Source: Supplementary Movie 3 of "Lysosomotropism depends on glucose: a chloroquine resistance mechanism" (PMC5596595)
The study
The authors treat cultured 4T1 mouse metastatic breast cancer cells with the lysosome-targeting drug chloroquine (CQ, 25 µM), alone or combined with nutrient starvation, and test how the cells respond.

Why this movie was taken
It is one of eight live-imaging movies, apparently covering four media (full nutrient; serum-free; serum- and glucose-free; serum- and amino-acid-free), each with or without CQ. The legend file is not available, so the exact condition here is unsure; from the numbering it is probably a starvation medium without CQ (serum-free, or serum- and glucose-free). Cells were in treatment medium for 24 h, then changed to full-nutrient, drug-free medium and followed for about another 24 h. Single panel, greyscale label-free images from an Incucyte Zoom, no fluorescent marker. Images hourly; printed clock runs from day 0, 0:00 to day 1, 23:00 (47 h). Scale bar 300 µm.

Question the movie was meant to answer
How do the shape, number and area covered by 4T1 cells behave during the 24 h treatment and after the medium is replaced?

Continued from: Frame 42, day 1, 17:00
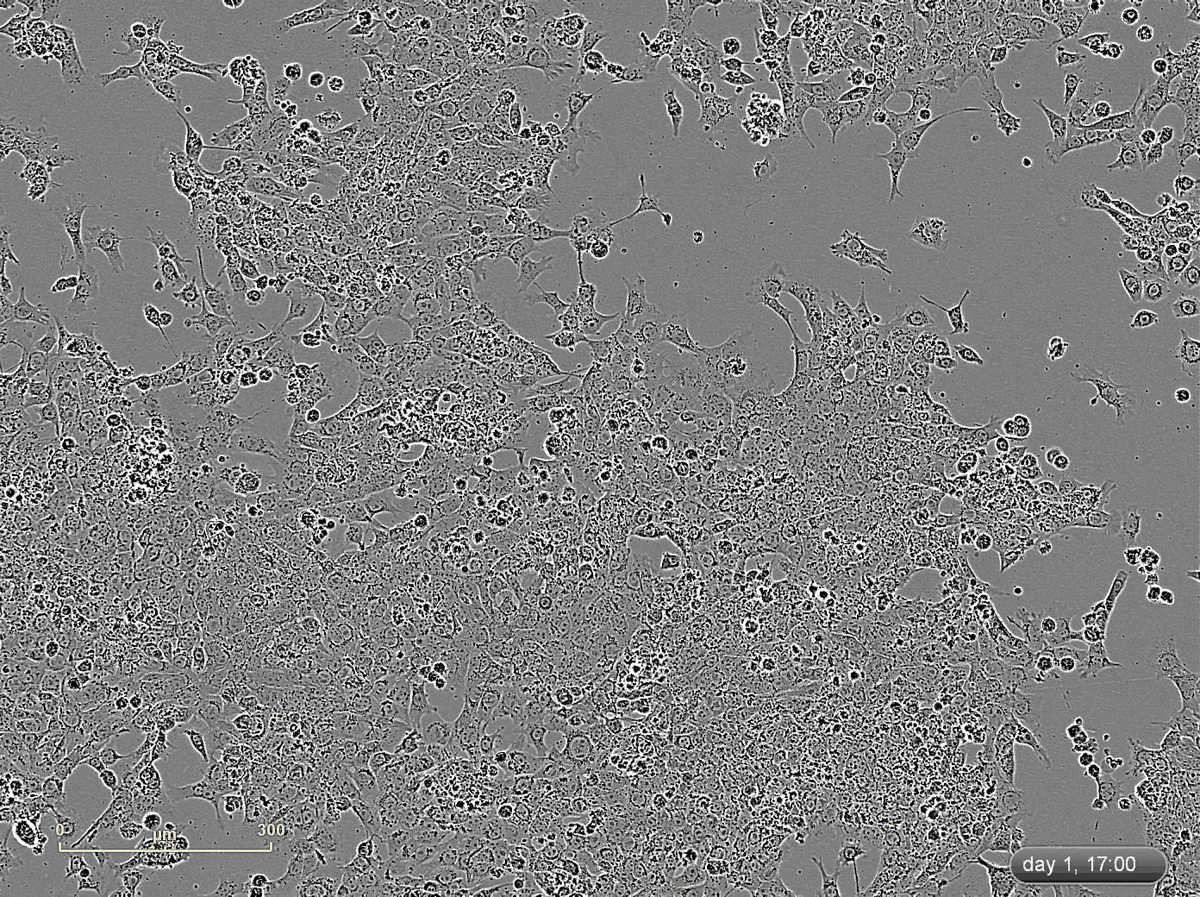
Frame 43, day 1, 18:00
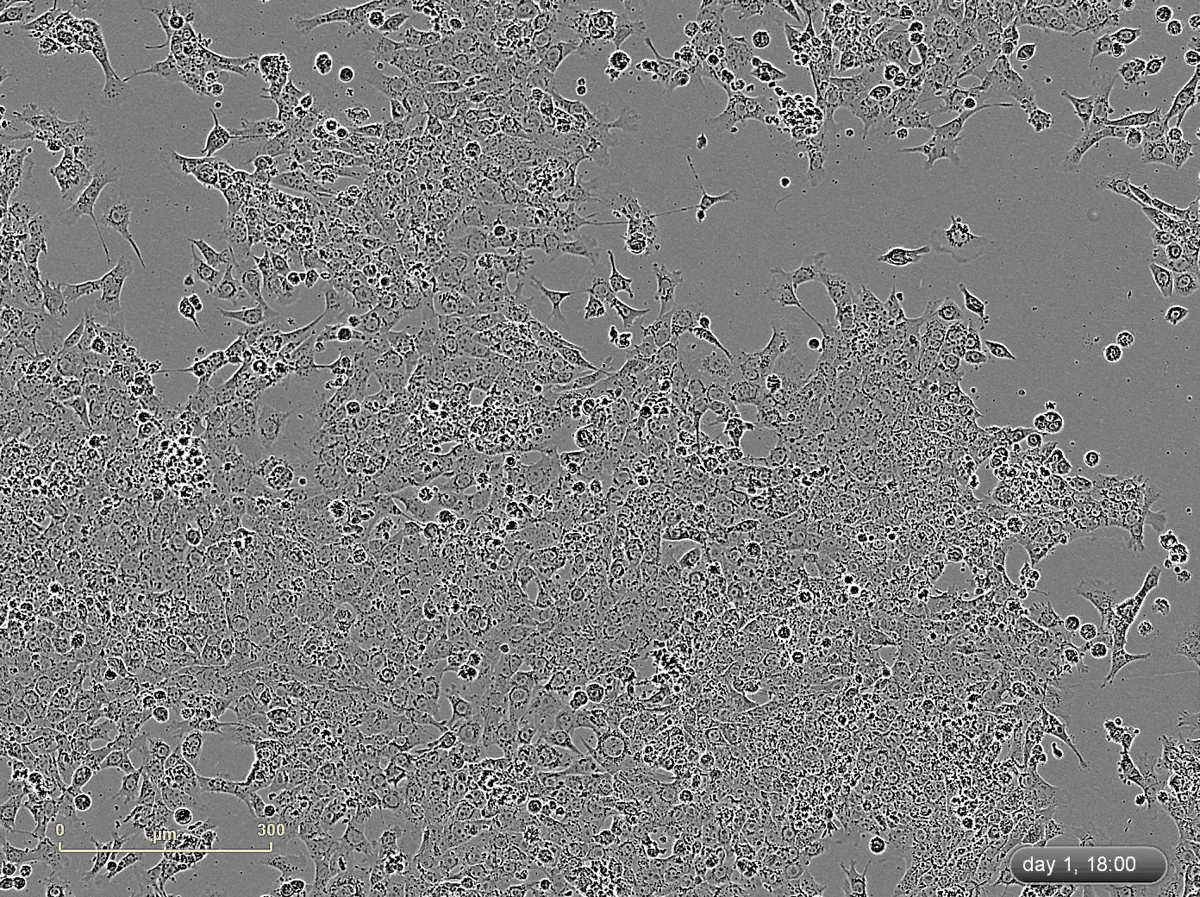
The 4T1 cells keep sealing the left sheet, but the loose network left of the right-hand column comes apart, so adhesion still fails first where few cells share the load. The chain running down from the central shelf breaks into a clump and several spiky single cells. A three-pointed cell near the clump moves farther from it relative to its neighbours, with a thin process still stretched between them. These cells persist, favouring traction and motility over death.

At the column's base, two adjacent holes open in flat sheet beside a thick clump, and small pockets appear deeper in; local actomyosin pull probably thins or parts cells there. Meanwhile, thin cells cover the enclosed holes in the left sheet, and the long-lived pocket narrows as its cell spreads.

Beyond the column, one isolated cell spreads a broad fan. Motility remains strong, but one hour of rearrangement says little about division rate, and no death wave appears.

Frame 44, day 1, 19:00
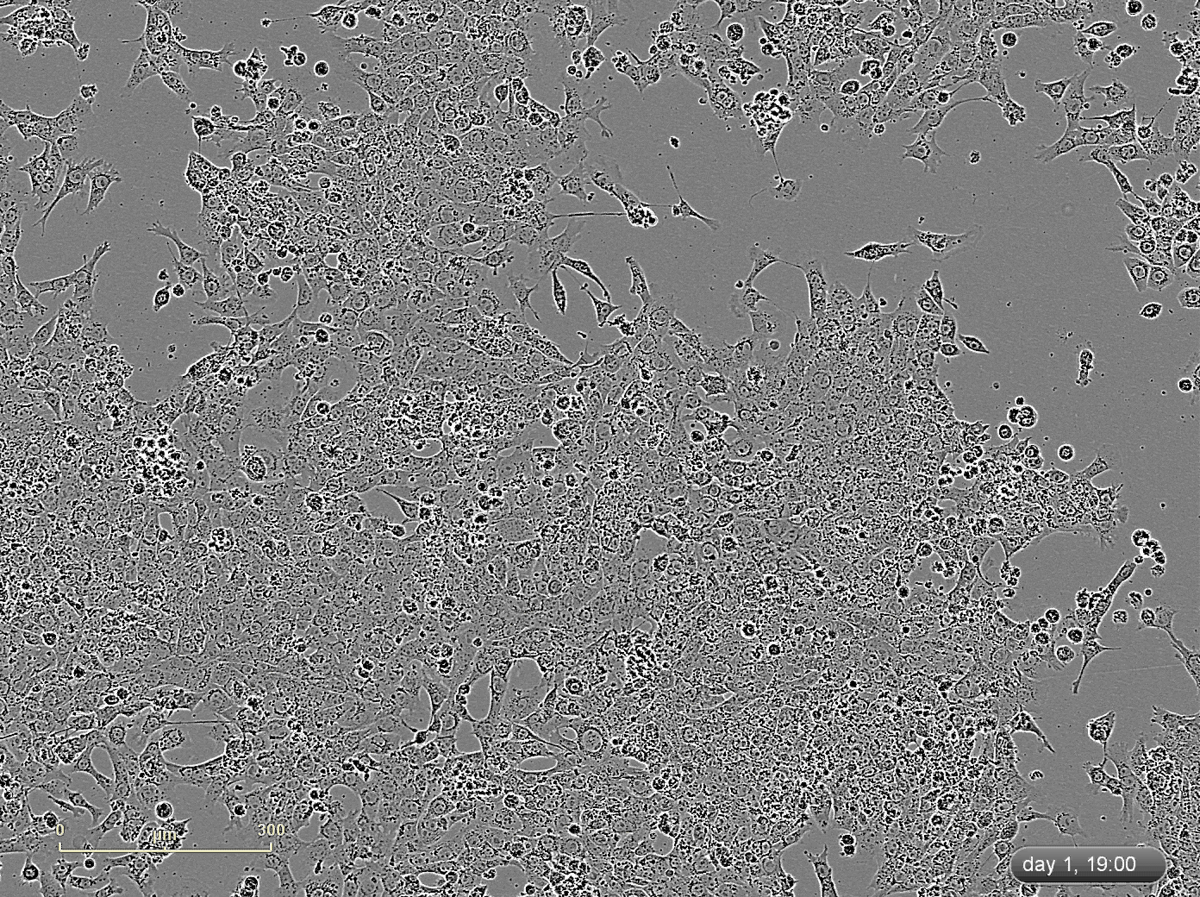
The 4T1 cells keep trading closure in one place for opening in another, so this is remodelling with little net gain. The two holes at the right-hand column's base mostly fill within the hour, leaving small pockets around a rounded cell. Lower in the central sheet, gaps enlarge and open beside elongated cells and smooth, curved margins, as expected where actomyosin tension exceeds cell-cell adhesion.

At the free edges, a cell leaves the upper-right island's lower tip and spreads a flat fringe while a thin tail tethers it to the clump, so traction outruns rear release. The reverse also happens: the clump beside the central shelf stretches toward the three-pointed cell, so the separation noted at 18:00 was not lasting. Near the upper-left island, two long-tailed cells shorten their processes, probably by myosin-driven retraction.

Some of the rounded string near the lower-right island flattens, which favours weak adhesion or contraction over death there. Faster proliferation is still not shown.

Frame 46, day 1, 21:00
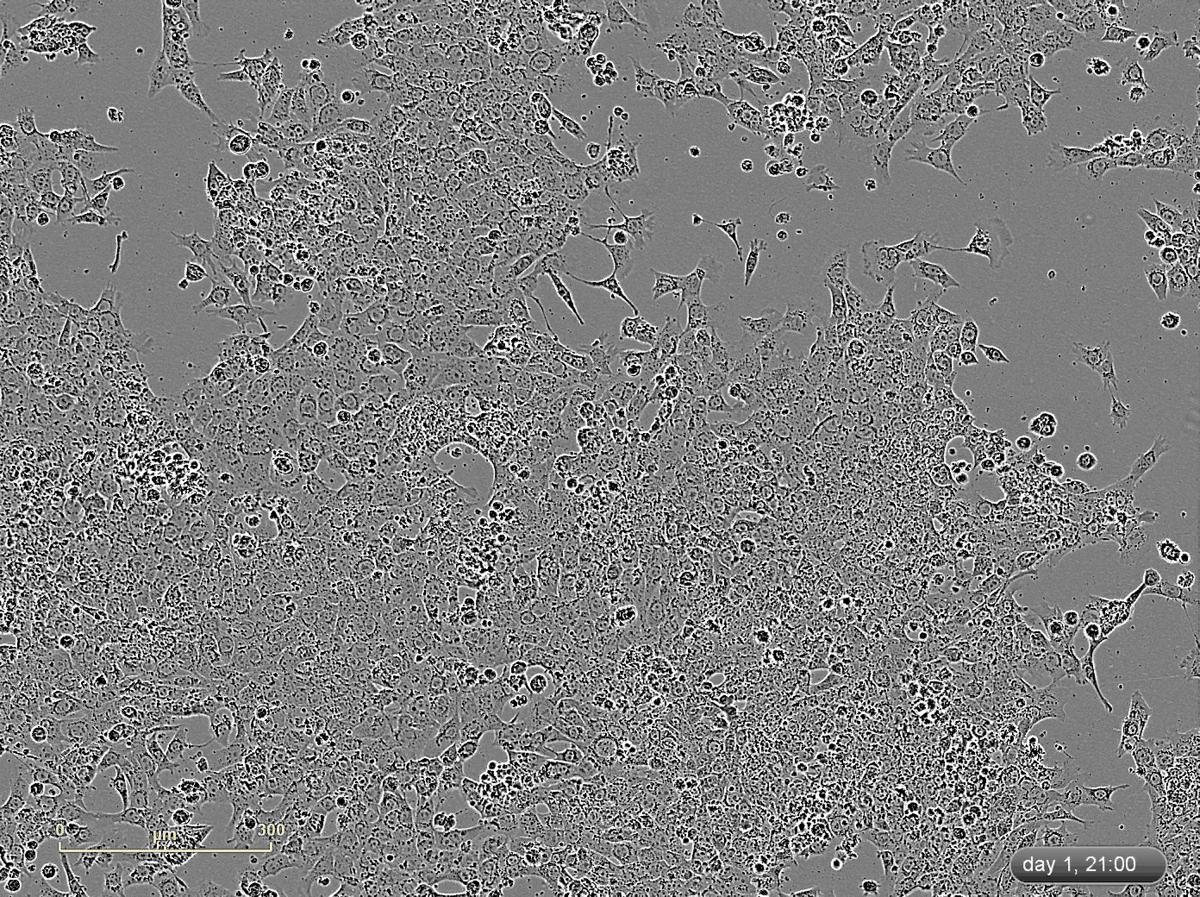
The 4T1 sheet tears and heals in neighbouring places, so tension still builds even where cells are crowded. Beside a thick, dense clump in the left-central sheet, a small crescent gap opens into an angular hole by 20:00, with thin strands stretched across it. By 21:00 the strands are gone and the hole is rounder, with a smooth rim. Actomyosin pull probably parted the junctions, leaving cell tethers that then failed. Another rounded hole opens at the right-hand sheet's edge. Yet the lens-shaped gap close to the first fills, and most of the lower central gaps close, too fast for division to be the main cause.

Outside the sheet, the cell tethered to the upper-right island is free by 20:00. The stretched clump gathers back toward the central shelf, leaving the three-pointed cell separate, so that reunion failed. Cells beyond the column meet and link, and cells of the rounded string spread and reach the sheet, supporting their viability. Motility remains strong; faster proliferation is still unproven.

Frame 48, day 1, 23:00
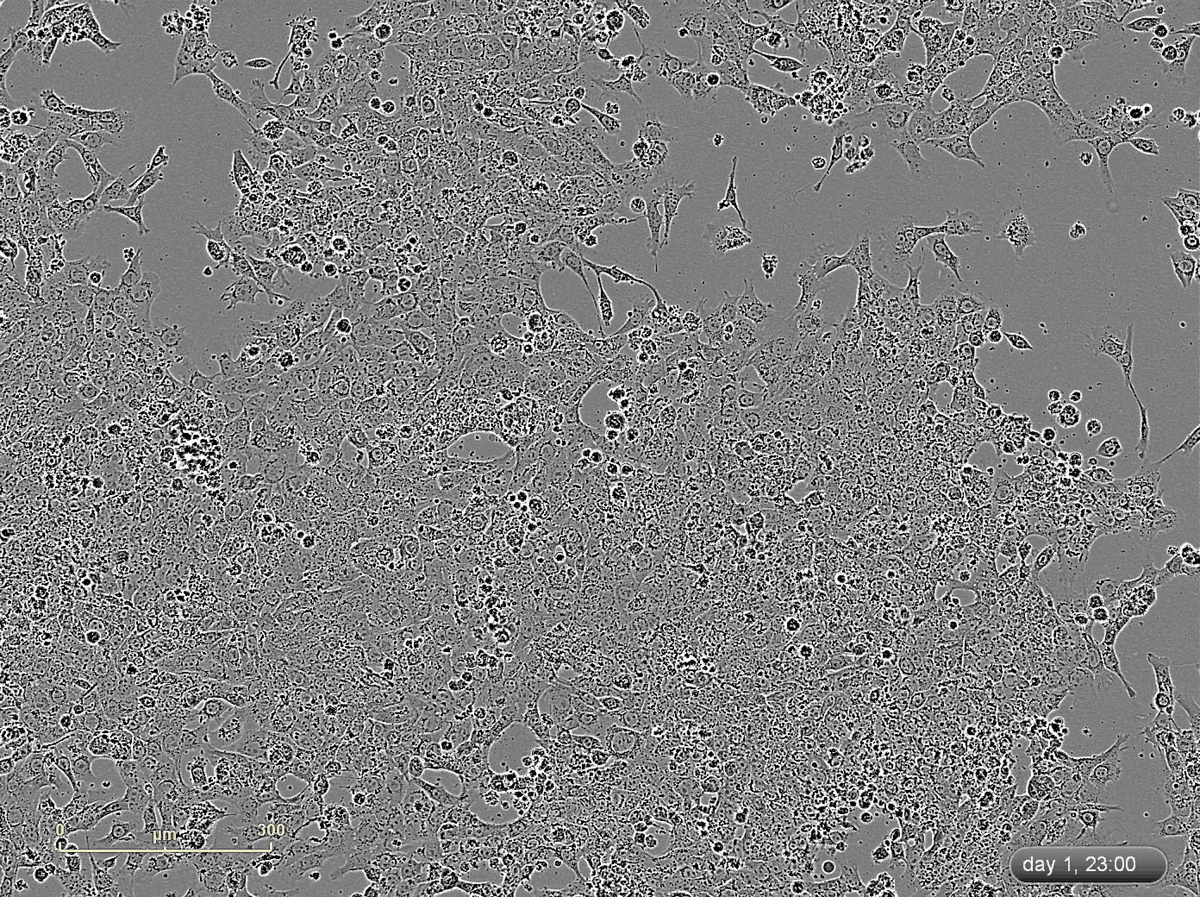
The 4T1 culture ends still remodelling, with protrusion and actomyosin pull reshaping a largely continuous sheet. The angular hole in the left-central sheet narrows to a lens as cells advance into it, while another opens and rounds up beside it, edged by rounded cells. The lower gap enlarges into a smooth-rimmed opening, and the right-hand sheet parts along its lower edge. Tension therefore probably persists despite crowding.

At the free edges, the three-pointed cell becomes part of an arch joining the central shelf to the sheet, so its separation was again temporary. The upper-right island meets its neighbouring cluster through flat cells by 23:00. The fan-shaped cell above the column loses its link and contracts into a spiky form.

Over 47 h, sparse islands covering 29% of the field became a crowded sheet covering about 82%, probably through division as well as spreading and migration. The sheet stays granular almost a day after replacement; crowding now adds texture, so this cannot show whether swollen lysosomes recover. Cells tolerated the treatment without a death wave, and cover rose at about one percentage point per hour in the second half of treatment and again after replacement. No sharp acceleration is seen, although area understates growth as the sheet fills.

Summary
4T1 cells build a sheet by adhering, spreading with actin-driven protrusions, migrating and probably dividing, while actomyosin tension pulls on their junctions. At day 0, 0:00 they form sparse islands among many rounded cells and clumps, covering about 29% of the substrate. During the 24 h treatment the islands fuse and crowd to cover about 57% by 23:00, and dark granules accumulate around their nuclei, from about 10 to 15% of the flat cytoplasm. Between 23:00 and day 1, 0:00 the sheets briefly pull inward and open a cleft, which cells largely close by 2:00. After the presumed return of full, drug-free medium, they spread clearly by 6:00, fill the large central bay between 10:00 and 14:00, and form a largely continuous sheet by 17:00. Holes keep opening and closing until 23:00, when about 82% of the field is covered. Gaps that fill within an hour or two must close mainly by spreading and migration, but growth in both area and crowding over 47 h probably requires division. No death wave appears.

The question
The movie answers this partly. For shape, cells in islands stay flat or spindly with active margins throughout treatment but become granular, while many others remain round; after replacement both forms persist within a denser culture. Area roughly doubles during treatment and keeps rising afterward, at about 0.9 percentage points per hour from day 0, 12:00 to 23:00 and 1.1 from day 1, 2:00 to 23:00, so no sharp acceleration follows replacement. Cell number appears to increase, but crowding prevents reliable counting and migration across the field edges may contribute.

The condition is not labelled. Companion movies make starvation without drug less likely than the numbering suggested: one culture grows faster (27 to 72% in 23 h) without becoming granular in its first 18 h or so, another stops and shrinks before regrowing, and a third vacuolates, breaks up and does not regrow. Steady growth with granule build-up best fits chloroquine in nutrient-containing medium, which these cells tolerate. That is an inference; the legend and a lysosomal marker would settle it.

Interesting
First, granules build up during treatment in cells that keep moving and spreading. Chloroquine swells lysosomes in other cells [PMC3125200], so cells may tolerate lysosomal swelling while nutrients last. The build-up is clear; its identity is a guess, and later crowding hides any recovery. Label with LAMP1 and LysoTracker, and follow washout at low density.

Second, several rounded clumps flatten and join sheets (day 0, 13:00–16:00; day 1, 9:00 and 14:00), and others detach and round again. Rounding may be a reversible, weakly adherent state. I am confident for the clumps followed, less so for single cells. Track individuals with a viability dye and a mitotic marker.

Third, sheets contract around the expected medium change, yet the first tear precedes it, and smooth-rimmed holes recur later even in crowded regions. Two of three companion cultures also lose cover at that hour, which favours handling acting on tension already built up. The tearing is clear; the cause is a guess. Compare mock handling with medium change, image myosin light-chain phosphorylation and E-cadherin, and inhibit ROCK.

Fourth, thick, bright foci persist within the sheet, notably one in the left sheet (day 1, 0:00 to 23:00). Cells may pile up through weak contact inhibition, or dying cells may collect there. Confidence is low. Use confocal imaging of nuclei with caspase-3 and Ki-67 staining.

